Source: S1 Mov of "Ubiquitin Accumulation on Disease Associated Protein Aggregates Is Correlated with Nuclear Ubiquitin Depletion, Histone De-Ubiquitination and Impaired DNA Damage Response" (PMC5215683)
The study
The authors ask how clumps of aggregation-prone proteins, such as a polyglutamine fragment of huntingtin, relate to the distribution of ubiquitin in cultured cells and to the cells' response to DNA damage. Ubiquitin is a small protein that cells attach to other proteins, singly or in chains.

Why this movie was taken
It is a baseline description of the live ubiquitin reporter; no aggregating protein or drug treatment is mentioned for it. The cells stably express ubiquitin with yellow fluorescent protein at its N-terminus (YFP-Ubi, shown in green). The signal reports both free ubiquitin and ubiquitin joined to other proteins. The text describes the stable line as human U2OS osteosarcoma cells, but the movie caption does not name the line, so this is not certain. Single panel, one colour. One image every 5 min; the printed clock runs from 0 to 130 min. No scale is given.

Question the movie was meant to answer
Where in living cells is YFP-ubiquitin found, and does its distribution change over time?

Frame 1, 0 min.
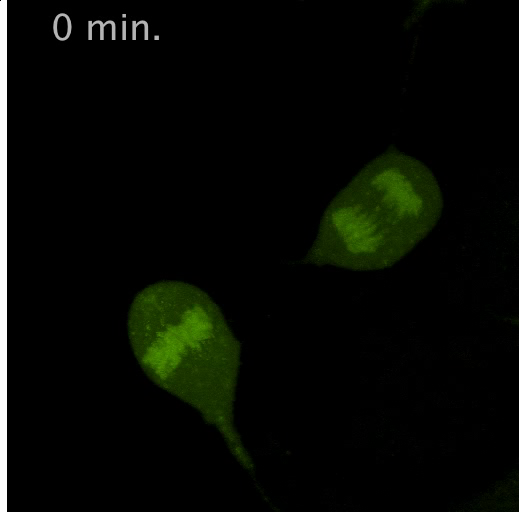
Human cells keep ubiquitin in a shifting balance between free molecules, single tags on proteins such as histones H2A and H2B, and chains that often send proteins to the proteasome. Ligases attach the tags and deubiquitinases recycle them, so YFP-Ubi maps the whole pool without separating free from conjugated forms. This untreated baseline asks where that pool sits and whether it moves.

Both main cells are in mitosis, rounded up but still tethered by thin processes. One holds its chromosomes in a ragged plate, at or near metaphase. Its neighbour is in anaphase, with two separating chromatid sets whose arms trail toward each other. That separation implies that the anaphase-promoting complex, itself a ubiquitin ligase, has already marked securin for destruction, though this reporter cannot show that step.

In both cells YFP-Ubi is concentrated on the chromosomes above a weaker, diffuse cytoplasmic pool, which suggests that much of it is bound to chromatin, probably to histones or other chromosomal proteins. This is notable because in other work H2A loses most of its ubiquitin on entering mitosis; some conjugates may persist here. Small cytoplasmic puncta, clearest beside the metaphase plate, may be ubiquitinated cargo on endosomes or other vesicles.

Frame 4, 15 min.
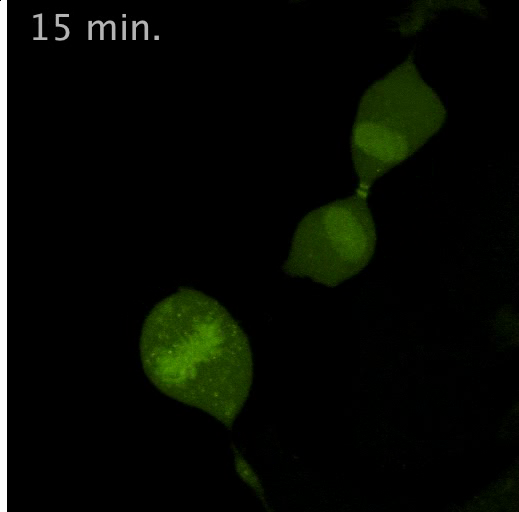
The anaphase cell has finished furrowing and become two daughters joined by a thin intercellular bridge. An actomyosin ring probably drove this: the waist was deeply pinched by 5 min and reduced to a narrow neck by 10 min. By 15 min YFP-Ubi forms two bands flanking a darker gap in the bridge, consistent with a maturing midbody. In other cells ubiquitin, ligases such as BRUCE and deubiquitinases gather there to regulate abscission; which proteins carry it here is unknown.

The compact chromatid sets have become smooth, oval nuclei that lie nearer the bridge. YFP-Ubi remains nuclear-enriched but contrasts less with the cytoplasm, as expected if decondensing chromatin spreads its conjugates over a larger volume. Nuclear import of free YFP-Ubi and renewed histone tagging may also contribute.

The neighbour has not entered anaphase. Its plate looks looser and its puncta more conspicuous, though tilt or focus could contribute; the spindle checkpoint may still be restraining the anaphase-promoting complex.

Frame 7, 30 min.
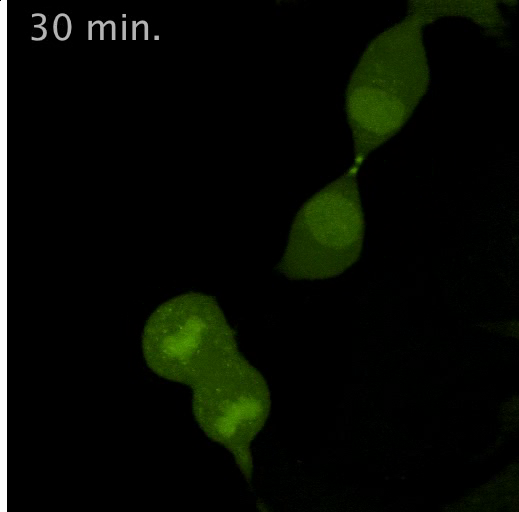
The second cell has now passed the metaphase-to-anaphase transition, so the checkpoint hold suggested earlier, if it was active, has lifted. Its plate was tight and still whole at 20 min, two chromatid sets were well apart by 25 min, and by 30 min the cell had elongated and begun furrowing between them. The switch is abrupt because the anaphase-promoting complex, once released, triggers destruction of securin and cyclin B: separase cuts cohesin, and falling Cdk1 activity permits furrowing. YFP-Ubi travels with both sets and stays bright as they compact, strengthening the case that it is bound to chromosomes. Its bulk distribution does not visibly register the burst of degradation, probably because those substrates are a tiny fraction of the pool.

The earlier daughters' nuclei have grown and rounded, consistent with continued decondensation and import. Their bridge has narrowed, and its YFP-Ubi bands have condensed into two bright spots flanking the gap, as expected of a maturing midbody; abscission is not evident.

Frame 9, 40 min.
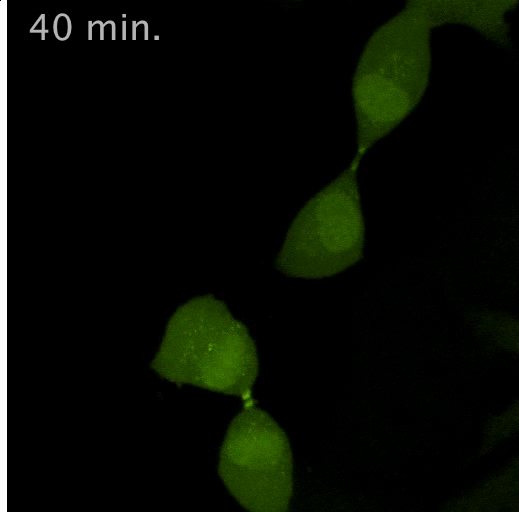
The second cell has completed furrow ingression and entered the same exit programme as its neighbour. The furrow, probably closed by actomyosin, narrowed to a short neck by 35 min while the chromatid sets were still compact bars. By 40 min YFP-Ubi had formed two bright bands flanking a dark gap in the bridge. This repeat suggests that ubiquitin or its conjugates gather beside the midbody as a regular step soon after furrowing, not as an oddity of one division.

Over the last 5 min the bars became broad, faint-edged nuclei near the bridge, and YFP-Ubi lost much of its contrast with the cytoplasm. Decondensation and nuclear reassembly probably dilute chromatin-bound ubiquitin; some deubiquitination or a focus shift could add to this. The upper daughter is losing its mitotic rounding, consistent with renewed adhesion.

In the older pair, the bridge has thinned and its flanking spots have moved apart and dimmed, perhaps as midbody ubiquitin disperses or leaves focus. The bridge still appears continuous, so abscission is not shown.

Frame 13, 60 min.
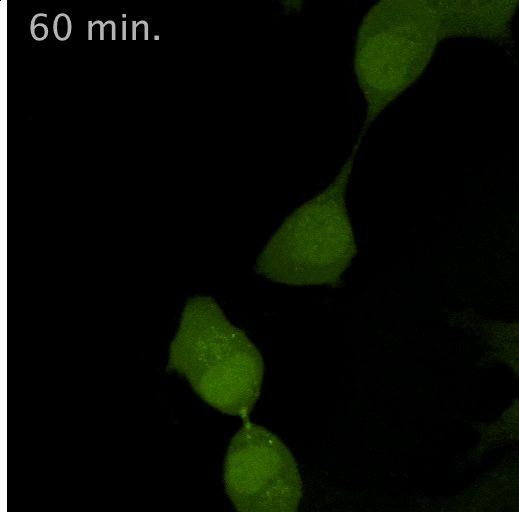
Both pairs are re-entering interphase, and the younger pair is repeating the older pair's midbody sequence more slowly. Its two YFP-Ubi bands condense into spots that are brightest at 45 to 50 min; by 60 min these lie slightly further apart and have lost roughly half or more of their contrast, but they remain visible. The older spots had already sunk to the level of the bridge by 45 min. The same order in both divisions favours real dispersal over focus drift, perhaps through deubiquitination, turnover or diffusion as the bridge remodels.

The older daughters have pulled apart, stretching their bridge into a long thin strand, probably by renewed adhesion and traction. It still looks continuous, so abscission is not shown.

The younger nuclei have enlarged and regained clearer outlines, as nuclear reassembly would produce, but their YFP-Ubi excess does not rebound: it stays near 1.4 times the cytoplasm from 40 to 60 min. The older nuclei slip from about 1.5 to 1.4 times as they grow. Chromatin-bound ubiquitin spreading through a larger nucleus would look like this; any import or histone re-tagging adds no visible net gain. In the younger upper daughter, puncta cluster beside the nucleus on the side away from the bridge, as endosomes or lysosomes would when gathering near the centrosome. The older upper daughter shows a similar group at 45 to 50 min, while the younger lower one also keeps bright puncta facing the bridge. Their identity is unproven.

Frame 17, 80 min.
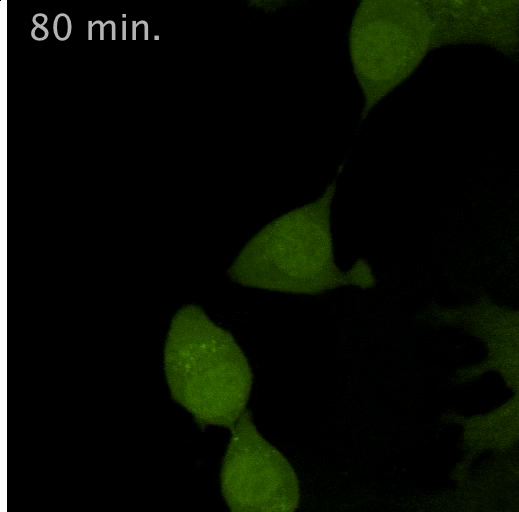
The older pair draws its bridge out until YFP-Ubi barely fills it, and the lower sister does most of the moving while the upper one stays almost in place. The lower sister puts out a small process at its trailing corner by 70 min, which by 80 min has broadened into a fan, as actin-driven protrusion and new adhesions would produce. A small bead stands out on the bridge from 65 min and lies near this sister by 80 min, when the rest of the strand is only a trace. The bead could be a midbody or a pocket of cytoplasm, and the strand may be severed or simply too thin to detect, so abscission remains unproven.

The younger sisters instead draw closer: their bridge shortens, and the lower one extends a tapered lobe beside it. Their bridge spots fade through 65 and 70 min. By 80 min one small spot remains at the base of the lobe, which may be bridge material or an ordinary punctum.

The nuclear excess of YFP-Ubi declines gently in all four daughters, for example from about 1.4 to just over 1.3 times the cytoplasm in the older lower sister. Continued nuclear growth and dilution of chromatin-bound ubiquitin could explain so gradual and shared a change; slow focus drift is not excluded. The perinuclear puncta persist as a shifting cluster, consistent with a lasting vesicle population.

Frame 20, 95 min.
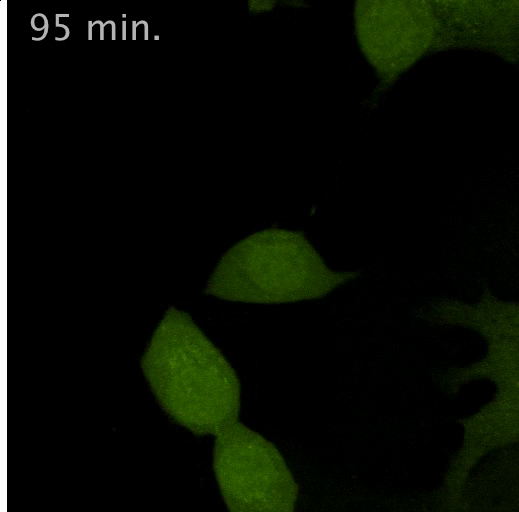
The older sisters have very probably separated, because the tension their bridge carried has gone. The lower sister's horn toward the bridge was still drawn out at 85 min, collapsed to a stub by 90 min and was nearly absorbed by 95 min, while the upper sister's tail became a short, frayed tip. The bead was still near the middle of the gap at 85 min and then travelled toward the lower sister as the horn recoiled, as a midbody remnant would if the cut lay on the far side and an undetectably thin thread still held it. The release therefore probably fell between 85 and 90 min. Whether ESCRT-III or simple traction made the cut cannot be told. This sister's trailing fan also withdrew to a spike, so that protrusion did not hold.

The younger sisters now abut broadly, probably overlapping rather than fusing. The upper one put out a small side lobe by 90 min, and its margin bulges there by 95 min as it spreads. Its puncta look more dispersed and its nuclear edge is blurred, partly because the puncta lie against it.

The older lower sister's nucleus holds its YFP-Ubi excess steady at about 1.3 times the cytoplasm, with an equally sharp edge from 80 to 95 min. Ubiquitin thus does not visibly leave or enter the nucleus while the cell recoils and changes shape.

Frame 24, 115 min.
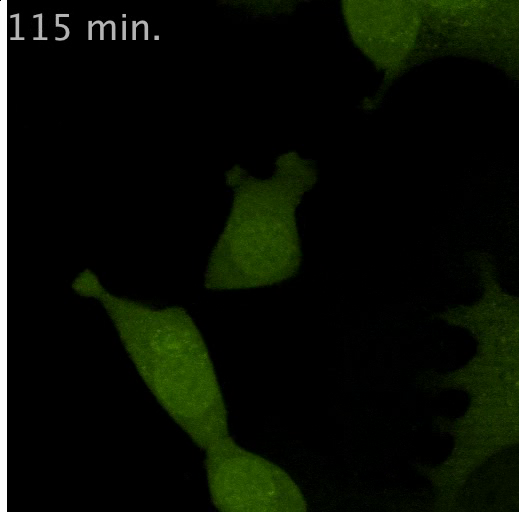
The older lower sister has repolarised: a small protrusion appears by 100 min on the side that had faced its sister, widens into a ruffled fan by 110 min and splits into two lobes by 115 min, while the trailing spike is absorbed. Rac- and Arp2/3-driven actin assembly probably pushes the new front, and myosin contraction probably draws in the spike. The bead stays beside the cell through 110 min, then disappears, perhaps overlapped or taken up.

The younger upper sister turns its side lobe into a long, knob-tipped process and stretches between this tip and its sister, drawing their contact into a waist. Its puncta regroup into a tight cluster between nucleus and process, so their earlier dispersal was temporary. Vesicles near a forward-facing centrosome would look like this.

The older lower sister's nucleus keeps its YFP-Ubi excess at about 1.3 to 1.4 times the cytoplasm throughout, with a readable outline. Migration reshapes these cells without visibly redistributing their bulk ubiquitin.

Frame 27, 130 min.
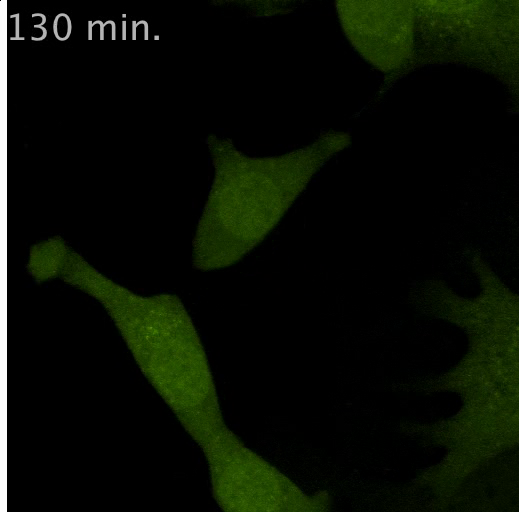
The older lower sister resolves the competition between its two fronts. The lobe on the side away from the fan-edged neighbour swells first, at 120 min, but has shrunk to a spike by 125 min, while the other narrows and lengthens into a long arm. The nucleus shifts forward and the rear rounds off, so the cell is translocating, probably by front adhesion and myosin-driven rear contraction. Its arm points toward its sister's tail, now thinned to a faint thread; whether they touch is unclear.

The younger upper sister's process thickens and its knob spreads into a broad pad, as a newly adhering tip would. The waist briefly ruffles, then widens, while its sister protrudes at the far end by 130 min. The puncta loosen again but stay on the process side of the nucleus.

YFP-Ubi remains enriched in the clearly focused nucleus of the older lower sister. Across the movie, its largest redistributions accompany mitotic exit and midbody formation, not migration.

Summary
Ubiquitin cycles between free molecules and protein tags as ligases attach it and deubiquitinases release it; YFP-Ubi reports the combined pool. At 0 min one cell is in anaphase and its neighbour near metaphase, with YFP-Ubi concentrated about twofold on the chromosomes of both. The first cell has cleaved by 15 min; the second enters anaphase between 20 and 25 min and has cleaved by 40 min. In each, YFP-Ubi passes from compact chromatids to larger, rounded nuclei whose excess over the cytoplasm falls quickly at first, then slowly, to about 1.3-fold. Dilution as chromatin decondenses and nuclei grow probably explains much of this. YFP-Ubi also forms two bands flanking a dark gap in the bridge, which condense into spots and then fade.

The older sisters stretch their bridge by 60 min and very probably separate around 85 to 90 min, when the lower sister's horn recoils. That sister then repolarises and migrates. The younger sisters come back together and remain in contact at 130 min, while the upper one extends a long process with a spread tip.

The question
The movie answers where YFP-ubiquitin is found clearly at low resolution: on mitotic chromosomes (0 and 30 min), in interphase nuclei above a diffuse cytoplasmic pool (60 and 130 min), beside presumed midbodies (30 and 60 min) and in cytoplasmic puncta. It also shows that the distribution changes, most strongly during mitotic exit and cytokinesis, and in the same order in two divisions. During later spreading and migration the bulk pattern is nearly constant.

The paper's companion control adds what this movie cannot: in a dividing cell, the non-conjugating YFP-UbiΔG is depleted from the chromosomes, so the chromosomal signal here needs ubiquitin that can be conjugated. The answer is still partial in molecular terms. YFP-Ubi cannot separate free from conjugated ubiquitin, the structures are not co-labelled, and two divisions are a small sample. The control's daughters stay pressed together, so it cannot say whether the midbody bands also need conjugation.

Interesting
1. YFP-Ubi marks metaphase and anaphase chromosomes strongly, although other work finds that a deubiquitinase, USP16, removes ubiquitin from H2A for mitotic chromosome condensation (PMC10998217). The companion control makes simple non-covalent binding unlikely, leaving residual histone tags or other chromosomal conjugates. In the companion proteasome-inhibitor movie, a mitotic plate goes from brighter to darker than its cytoplasm within about 45 min, which suggests that these tags are exchangeable; in other work proteotoxic stress draws ubiquitin from histones (PMC1613237). The localisation is certain, the substrate is not. Identify ubiquitinated proteins on purified mitotic chromosomes.

2. Midbody-flanking YFP-Ubi disperses before the older sisters separate: it is barely detectable by 45 min, yet their bridge looks continuous at 60 min. The younger pair's spots last longer after forming, in a bridge that is not being stretched, so traction and thinning may set the pace as much as local deubiquitination. I am moderately confident of the order. Co-image tubulin and ESCRT-III while inhibiting midbody deubiquitinases.

3. In both upper daughters, puncta gather beside the nucleus away from the bridge (older pair 30 to 50 min, younger pair 60 min), and in the younger one they later lie on the side of its long process (130 min). Centrosome-directed vesicles could share that polarity, but in the older daughter most of the cytoplasm lies on that side anyway, so confidence is low. Co-label endosomes, lysosomes and the centrosome, then depolymerise microtubules.

